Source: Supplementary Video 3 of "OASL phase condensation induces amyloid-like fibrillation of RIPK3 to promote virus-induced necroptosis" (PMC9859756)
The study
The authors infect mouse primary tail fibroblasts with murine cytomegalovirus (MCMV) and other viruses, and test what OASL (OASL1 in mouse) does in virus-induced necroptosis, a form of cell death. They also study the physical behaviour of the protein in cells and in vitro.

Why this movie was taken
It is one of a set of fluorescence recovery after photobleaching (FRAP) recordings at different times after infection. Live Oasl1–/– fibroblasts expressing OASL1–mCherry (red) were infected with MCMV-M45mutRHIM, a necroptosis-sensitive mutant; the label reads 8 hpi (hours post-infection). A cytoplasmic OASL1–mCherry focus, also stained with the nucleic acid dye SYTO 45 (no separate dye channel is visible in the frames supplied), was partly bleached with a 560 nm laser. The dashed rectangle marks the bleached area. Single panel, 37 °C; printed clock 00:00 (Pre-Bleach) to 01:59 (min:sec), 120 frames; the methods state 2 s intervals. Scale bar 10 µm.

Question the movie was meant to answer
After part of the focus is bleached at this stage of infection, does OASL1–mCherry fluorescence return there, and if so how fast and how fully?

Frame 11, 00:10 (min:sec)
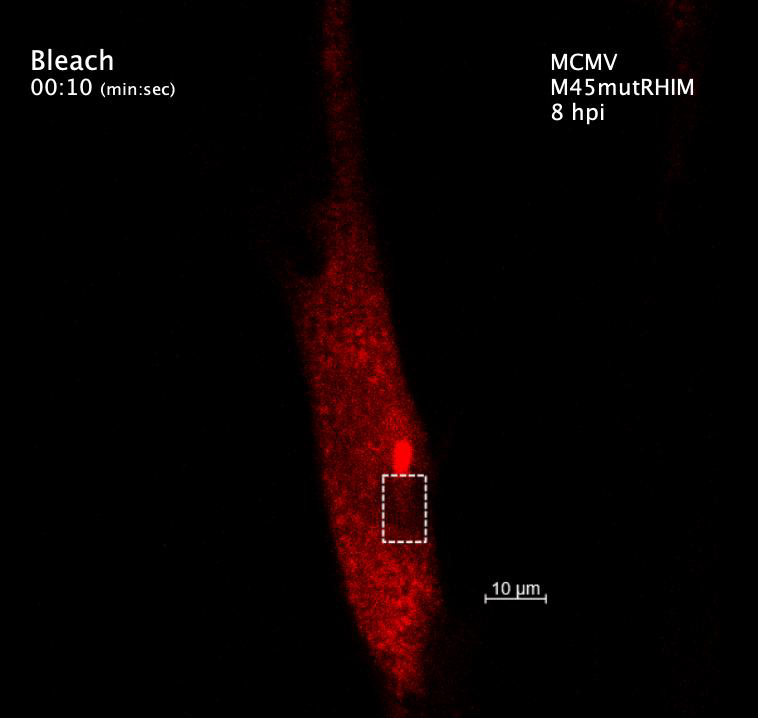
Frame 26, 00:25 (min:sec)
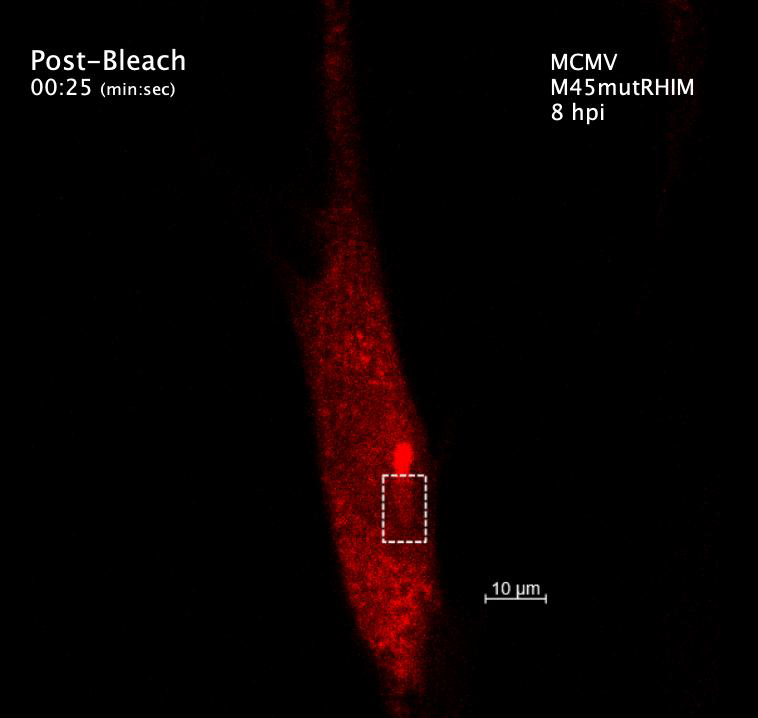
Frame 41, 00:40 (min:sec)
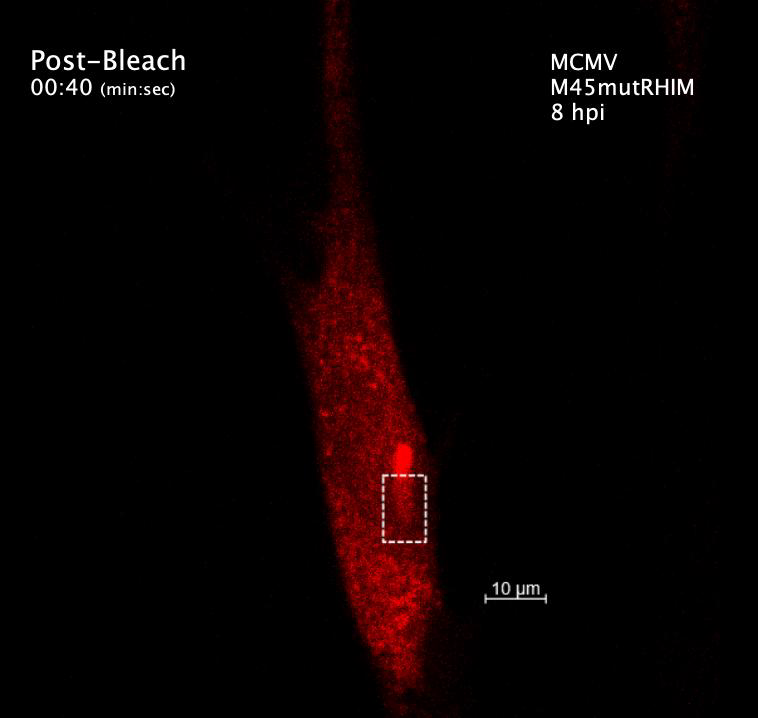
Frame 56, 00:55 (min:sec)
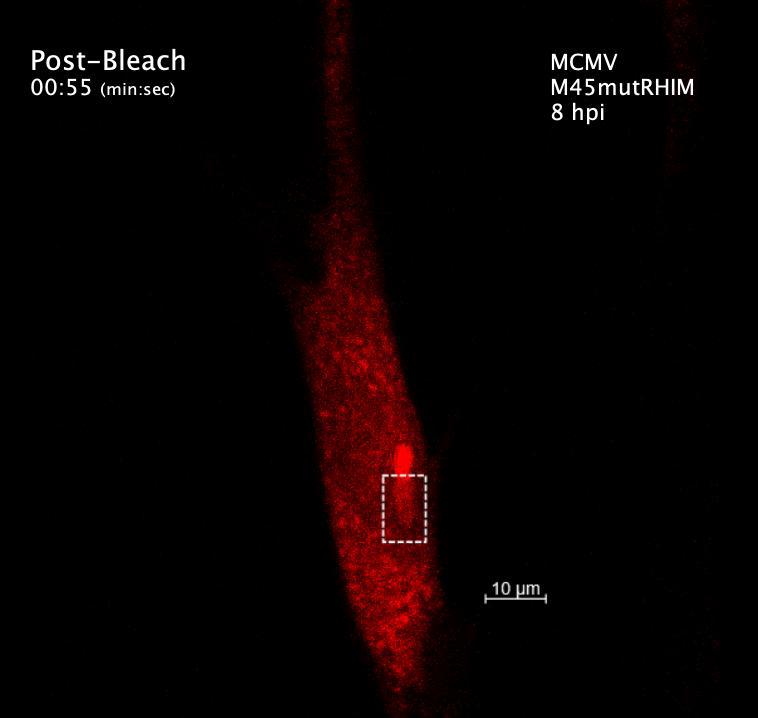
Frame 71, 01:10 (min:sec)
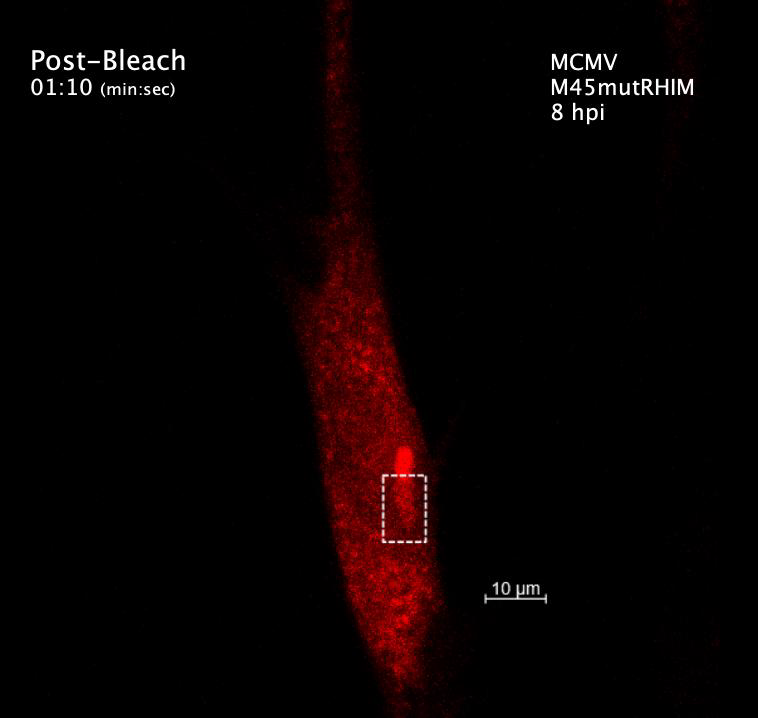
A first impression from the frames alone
OASL1 returns along the whole bleached segment while a sharp step at the stub persists: exchange with the cytosol without visible mixing along the focus. Seen: unbleached OASL1–mCherry reappears along most of the segment, including far from the stub, yet the bright/dim step stays abrupt for over 100 s and travels with the focus. Established: a freely mixing liquid would blur such a step and leave a bleached-side gradient that widens with time. Inference: the focus may be a porous, cytosol-permeated scaffold. OASL1 would bind and unbind at local sites and hardly travel between them, so whole-focus 'fluidity' and client exchange are separate properties here. An RNA or partner-protein scaffold that is itself immobile is a guess.

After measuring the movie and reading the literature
Half-bleached OASL1 focus refills without an advancing front
In one virus-infected cell at 8 hours, the bleached half of an OASL1 focus regained about a third of its light along its whole length, the far tip somewhat later, while its border with the unbleached half stayed put, so most of the OASL1 there looks locked in place, and where the returning part came from is only partly settled.

The test that would settle this, a dip in the unbleached half, cannot be run: that half is clipped in the display. All statements below concern one 8 hpi focus in one cell.

OASL1 gathers with double-stranded nucleic acid in foci of infected fibroblasts. Here an elongated focus has its lower half bleached. The first reader saw light return along the whole bleached half while the border stayed sharp, and inferred exchange with the cytosol with hardly any travel along the focus.

The pattern is largely there. The focus drifts almost rigidly. In its own frame the bleached half brightens without an advancing front: by frames 26-40 every position has 55-71% of its final gain, and centre and rim rise nearly together. It is not even, however: the tip lags (38 against 25 frames, slower in at least 99% of bootstraps). The border does not move on the focus or steadily widen, although the box outline hides much of it until late. A mixing liquid fed only from the stub fits worse and would smear the border to 16-24 px; slow mixing would go undetected.

Correcting for clipping, only about a third of the light returns, close to the paper's 39%. That explains most of the observation: if two thirds is immobile, that pool alone keeps the step. The step therefore says nothing about whether mobile molecules travel. Fits allow them up to 2-3 µm, and the stub's excess dimming could supply 29-53% of the gain, or more if uncorrected. So two pools are supported, cytosol as the main source is only moderately likely, and negligible travel is not shown. A porous or RNA scaffold is untested.

The one testable other movie (6 hpi, one cell) also refills without a clear front, yet its border contrast fades to about 0.3. The difference may be only a larger exchanging share at 6 hpi, so it does not show a switch from mixing to non-mixing.

The paper reports lower recovery at 8 hpi as possibly gel-like and mentions exchange with the surroundings, but plots region averages. Half-bleach tests of this very question are published, as are static plus exchanging pools of PKR on dsRNA, and slower FRAP during infection explained by more binding. What remains new is the position-resolved description of one OASL1 focus. An unclipped half-bleach measuring both halves, in several cells, would decide.

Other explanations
1. Single well-mixed liquid fed only from the stub: about 0.03; k=0 fit worse and 16-24 px smearing absent.
2. Two pools, mobile pool also moving 1-3 µm inside the focus, with part of the supply from the stub: about 0.4; favoured by the slower tip and stub dimming, not excluded by fits. It overlaps the best explanation.
3. Two pools, strictly local binding with negligible travel (first reader): about 0.25; compatible with low-D fits, but the tip lag then needs another cause, such as slower access or locally depleted cytosol.
4. Sharp step made by clipping and the overlay: about 0.1 as a full explanation. Clipping hides most of the step height; a strongly mixing liquid put through the same clip and mask would still broaden, but slow mixing (D up to about 0.3 px2/frame) would not be detected.
5. Out-of-focus cytosol or focus drifting into the box: about 0.05. Recovery survives flank subtraction and motion correction and follows the focus outline.

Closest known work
Nearest: PMC9758202 (MOCHA-FRAP, opened): half-bleaching separates phase-separated condensates (internal mixing, dip above 10% in the unbleached half) from binding to clustered sites. Same logic; different proteins, and it needs the unclipped unbleached half that this movie lacks.
PMC9859756 (source, opened): slow partial recovery at 8 hpi and exchange with surroundings; only ROI means.
PMC9086502 (PKR clusters, opened): another dsRNA sensor; about 50% recovers, half-life 3.9 s; one pool exchanging with cytosol, one static. No half-bleach geometry seen.
PMC9388085 (dsRNA-induced foci, opened): most PKR stably associated, dsRNA binding lowers mobility.
PMC6522219 (HSV-1 compartments, opened): Pol II FRAP slows during infection through more DNA binding, not ageing; a rival to the 'gel' reading.
PMC8580480 (opened): theory for spatial FRAP fits.
LEFT AS NEW: only a position-resolved description, in one focus, of front-free partial recovery with a border that stays, for OASL1.

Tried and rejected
Supply from the stub alone (k=0): fits worse. Direct dip in the unbleached 8 hpi half: impossible because clipped; a shoulder fit was used and depends on the cap (361 to 283, or 313 to 256). Using the 6 hpi movie as proof that mixing blurs a step: withdrawn, because it too recovers without a clear front, so its step may fade by exchange alone. Step width with unclipped stub: loosely constrained (bootstrap sd 0.5-2.6 px). Bounding mobile-pool D: only a weak upper bound. Strict evenness along the length: rejected, the tip lags. Frame interval: unresolved. A check crashed part-way and was redone.

